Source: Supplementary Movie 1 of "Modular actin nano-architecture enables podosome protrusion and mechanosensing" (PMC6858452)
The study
The authors use fluorescence and super-resolution microscopy on primary human dendritic cells, derived from blood monocytes, to study how actin and its binding proteins are organised in podosomes, small actin-based protrusions used for invasion and local matrix degradation, and how substrate stiffness affects them.

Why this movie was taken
It is the live-cell counterpart of fixed-cell stainings. One cell was transfected with cortactin-BFP (cyan; associates with branched actin), vinculin-GFP (green; adaptor protein), α-actinin-tagRFP (red; associates mainly with linear actin filaments) and Lifeact-iRFP (magenta; actin). The same small field is shown in every panel. Top row: the four single channels, as labelled. Rows below: the six pairwise merges, identified by their colours; the other spaces are empty. Conventional epifluorescence, 37 °C, one image every 6 s; the printed clock runs from 6 to 276 s. Pixels are large because the field is strongly enlarged; no scale bar is given.

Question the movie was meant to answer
In a living cell, where is each of the four proteins relative to the others at a podosome, and does this change over time?

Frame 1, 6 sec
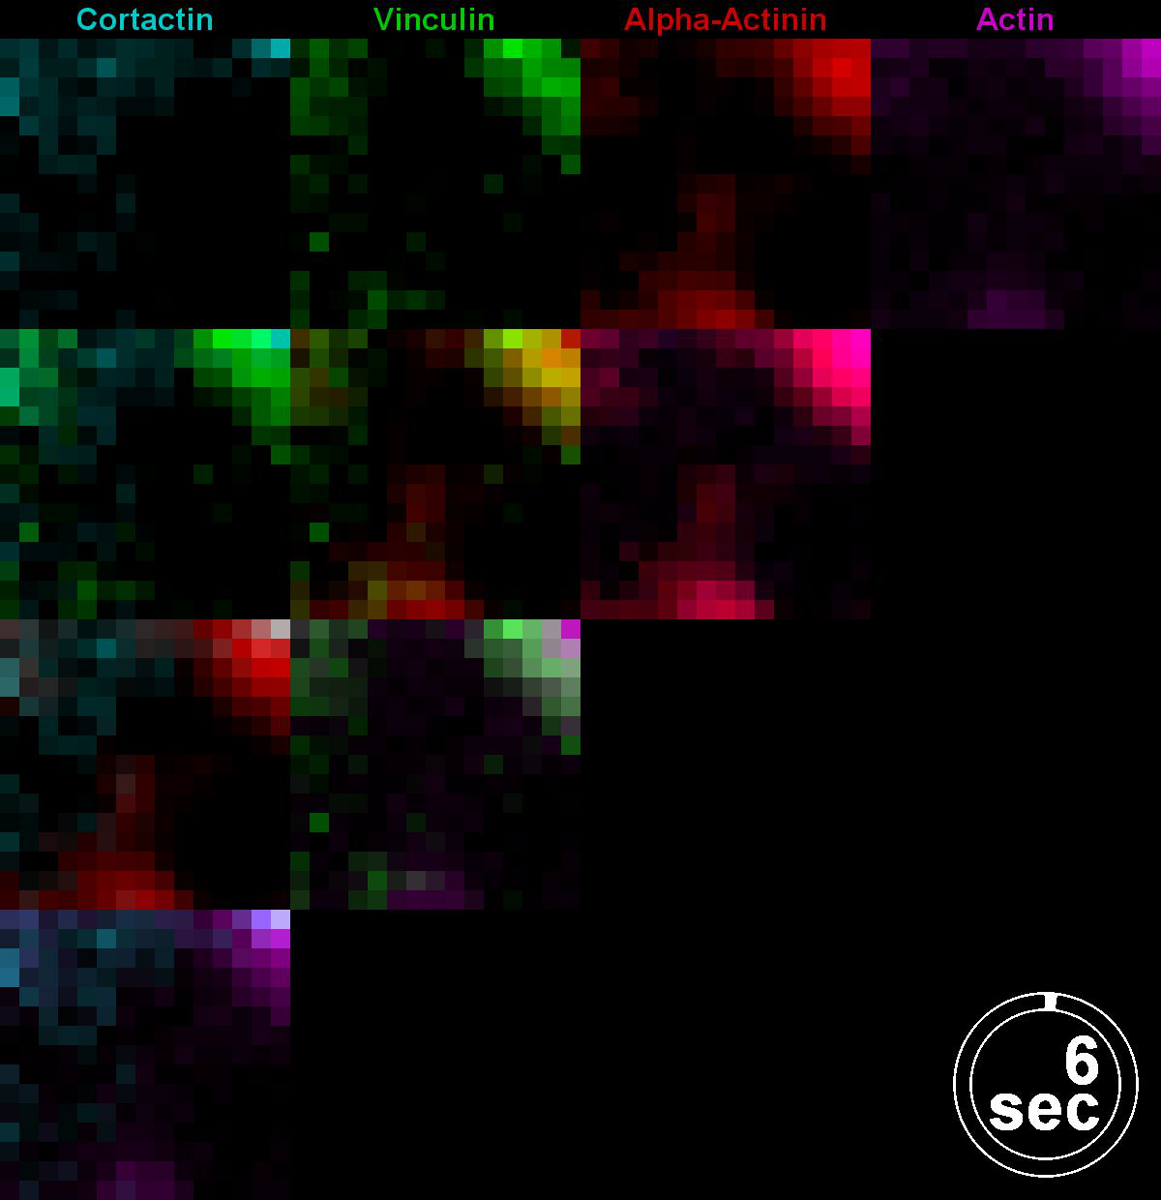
A dendritic cell grips and probes its substrate with podosomes, each a protrusive actin core surrounded by adhesion proteins. From other work, Arp2/3 builds the core's branched network, which cortactin binds and stabilises, and polymerisation pushes the membrane against the substrate. Linear filaments, crosslinked by α-actinin and tensed by myosin II, connect the core to a ring of integrins and adaptors such as vinculin, and also link neighbouring podosomes. The four probes therefore ask whether branched actin, linear actin and adhesion machinery occupy distinct zones in a living podosome, and whether those zones hold as it changes.

At 6 s the middle of the field has no podosome: all four signals are near background. A neighbouring podosome, probably, is cut off at one corner, and its visible flank already looks layered. Cortactin is concentrated at the extreme corner, actin and α-actinin spread further out, and vinculin peaks outside the actin maximum, dropping at the corner itself. At the opposite edge, α-actinin with weaker actin and little cortactin or vinculin tapers into the empty area, perhaps linear filaments or another structure's margin. Faint cortactin and vinculin along one side could be cytoplasmic pools. With so few pixels and epifluorescence blur, these zones are provisional.

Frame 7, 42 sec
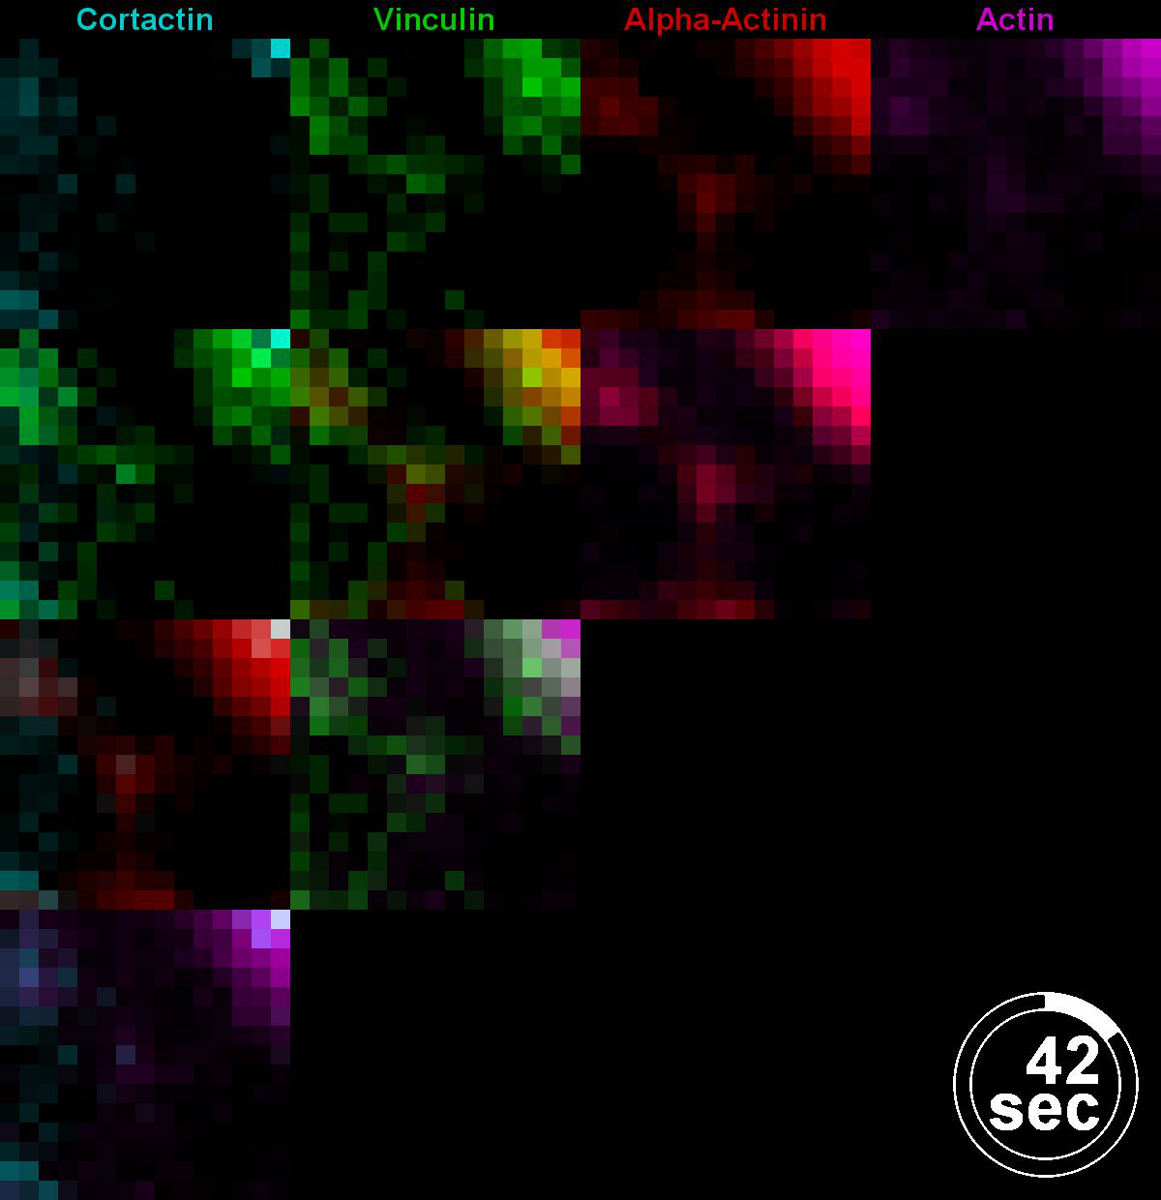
A small actin-adhesion assembly is probably starting in the formerly empty middle, perhaps the seed of a new podosome. The α-actinin that tapered in from the edge has gathered into a faint focus near the centre, while its base and the actin there have dimmed. This could be material splitting off or shifting from a fading structure, or new recruitment beside it. Weak vinculin becomes persistent at the focus by about 36 s, slightly toward one side, and faint actin now overlaps it. Cortactin barely rises above noise there, so a branched core is not yet evident; the order of recruitment remains uncertain with signals this weak.

The corner podosome keeps its layering: cortactin stays at the extreme corner, with vinculin highest further out. Along the side, α-actinin, vinculin and some actin now concentrate together, which favours a small adhesion structure over the purely cytoplasmic pool I suggested earlier.

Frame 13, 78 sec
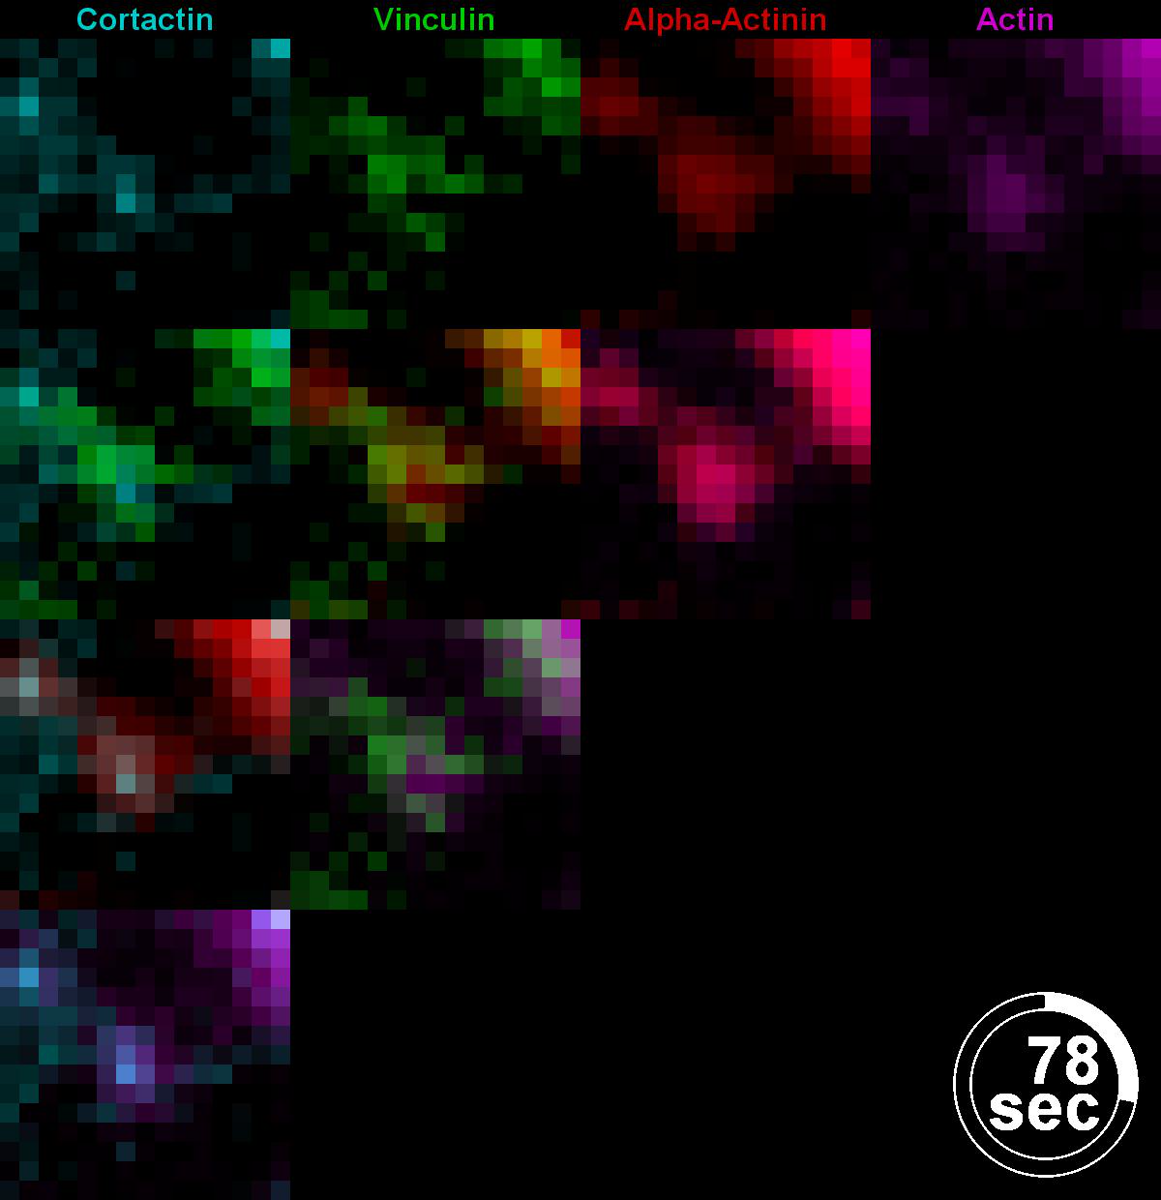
The central seed has become a young podosome, with a branched-actin core forming inside adhesion material. Vinculin first gathers right at the centre, peaking as a compact patch at 54 s; actin condenses into a clear spot from about 60 s. Cortactin is a faint cluster there from 54 s and distinct at 66–72 s, almost on the actin peak. Cortactin therefore rises roughly with actin and after α-actinin, as expected if Arp2/3-built network accumulates in the core; its weak signal could still hide an earlier start.

As the core strengthens, vinculin at its centre falls to less than half its 54 s level and remains mostly along the flanks, a patchy, incomplete ring. The growing core may exclude adhesion complexes, or vinculin may be re-recruited where integrins bear load at its margin. α-Actinin spreads wider than cortactin, consistent with linear filaments surrounding the core.

α-Actinin at the opposite edge fades as the centre grows, so redistribution remains possible. α-Actinin and vinculin bridge the podosome and the side structure, perhaps along connecting filaments. The corner podosome has lost about half of its early vinculin while its cortactin and actin hold nearly steady, so its adhesions are probably loosening before its core gives way.

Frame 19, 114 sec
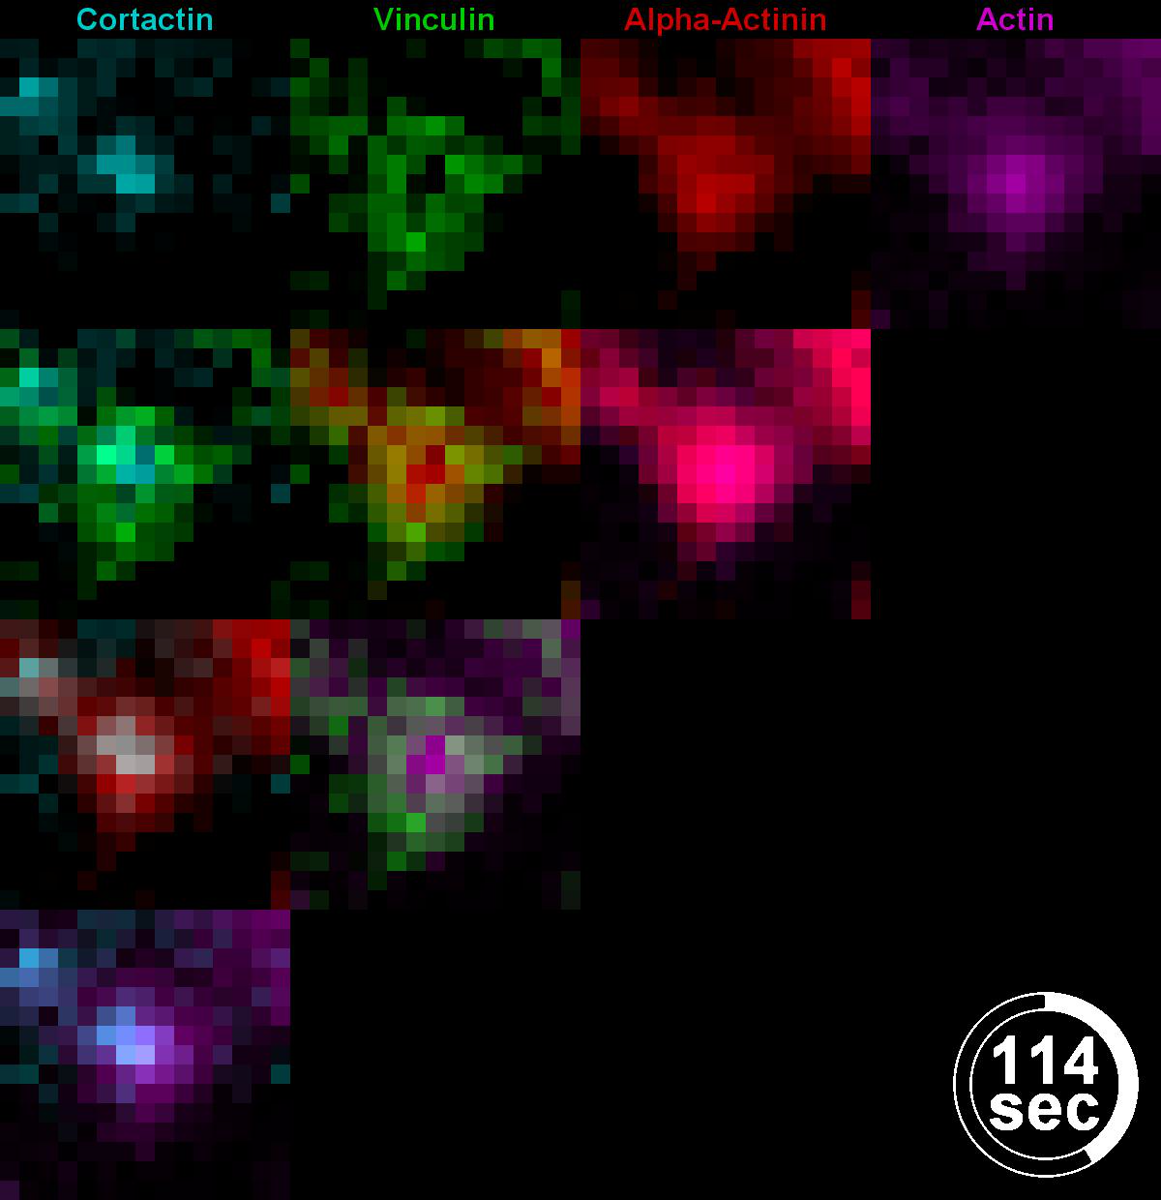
The young podosome is maturing: its core keeps polymerising while the surrounding adhesion zone closes into a more complete, still patchy ring. Actin and α-actinin build steadily, roughly doubling at the centre since 78 s, and cortactin strengthens on average as well but stays a small focus. Cortactin remains the narrowest signal; α-actinin covers the core and extends beyond it, as expected if linear filaments enclose a branched centre. Vinculin forms a small ring close around the core, thinnest on the flanks away from the side structure, with its clearest gap at the actin peak, so core growth and adhesion recruitment advance together. At 108 s the gap is partly filled, so it is not yet stable. Growth continues with α-actinin at the opposite edge already gone, making recruitment from the cytosol more likely than redistribution from there.

The corner podosome meanwhile loses its core: cortactin fades to background and actin falls by nearly half, while vinculin, already reduced, almost disappears and α-actinin persists best. It is probably disassembling, adhesions first, then branched core, with linear filaments lasting longest. Sliding out of view would have taken its centre away before the ring on the near flank, the opposite of what happens. α-Actinin now links the new podosome to both neighbours, consistent with connecting filaments.

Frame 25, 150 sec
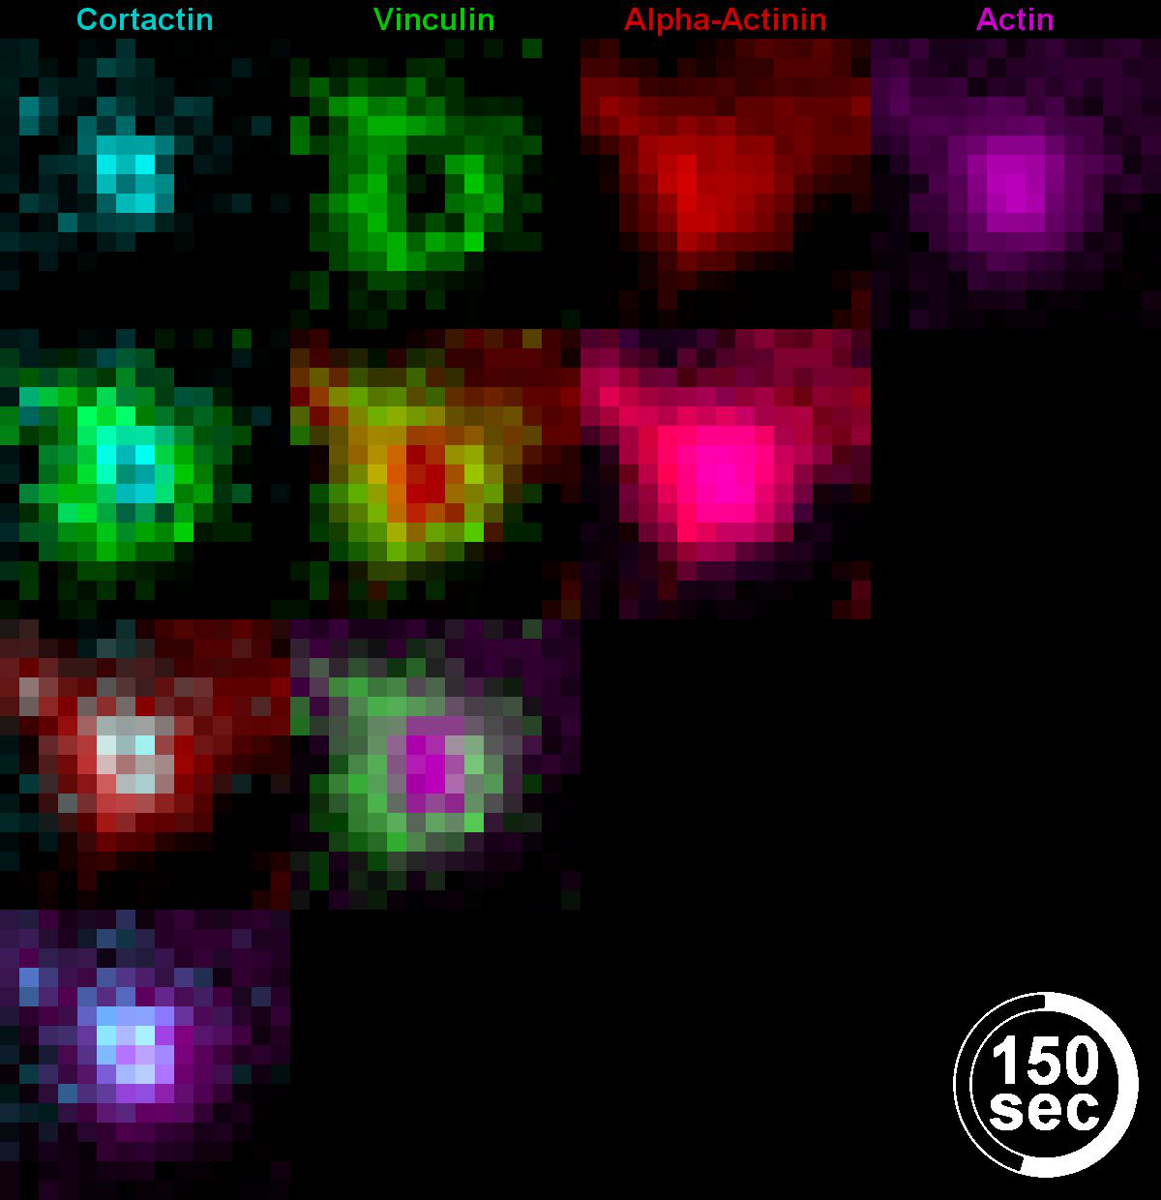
The podosome now reaches its mature plan, a branched-actin core inside a closed adhesion ring. Vinculin's gap opens from a small notch into a clear hole by about 132 s and then persists, so the zoning is stable rather than flicker. The actin maximum sits in that hole, and cortactin overlaps it, slightly toward the side neighbour. Cortactin brightens at 120 s, holds about level, then broadens by 150 s, suggesting continued Arp2/3-dependent growth.

Vinculin increases around the core while it falls inside, so the ring gains adhesion material as its centre clears. Probably, filaments pulling from the core load integrins at its margin and recruit more vinculin. α-Actinin fills the hole and reaches under the ring, bridging both zones; in epifluorescence, linear filaments around or over the core would look the same.

The ring is thickest on the half facing the side structure, whose own cortactin fades. In the corner podosome, α-actinin, already declining, falls to about a fifth of its peak by 150 s with cortactin and vinculin gone and actin low, so its disassembly is nearly complete.

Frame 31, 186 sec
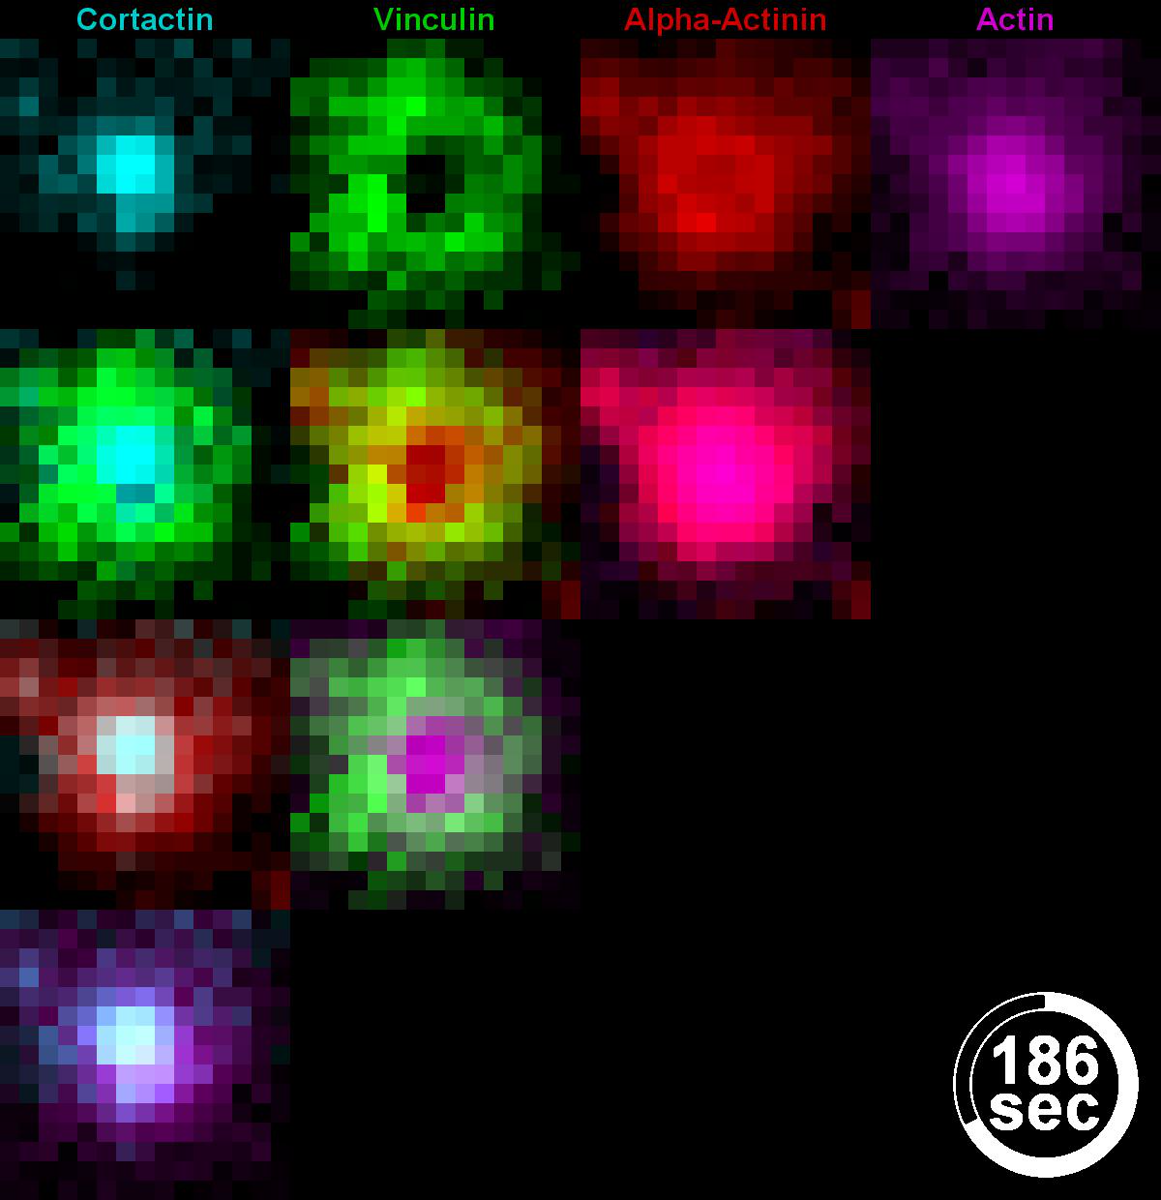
The mature podosome now expands mainly outward: its adhesion ring and linear-filament zone widen faster than the core inside them. Vinculin in the ring rises by about half and roughly doubles further out, on every side including the flanks that were thin, while its central hole grows only slightly. Adhesion material is therefore being added at the periphery, probably because more radial filaments load more integrins there. A vinculin-rich patch on one flank recurs from 156 s, so recruitment may be stronger where local tension or integrin density is higher.

Cortactin climbs by about a quarter to a third at the centre and spreads a little, while actin rises modestly. This suggests a denser, slightly larger branched network. α-Actinin spreads into a rounder zone as the corner bridge fades, but at the centre it has levelled off since about 162 s while it keeps rising around, so its profile is now flat-topped. New linear filaments are probably being added around the branched centre rather than through it, though a real central dip is not yet clear and epifluorescence blur mixes signal from above and around the core.

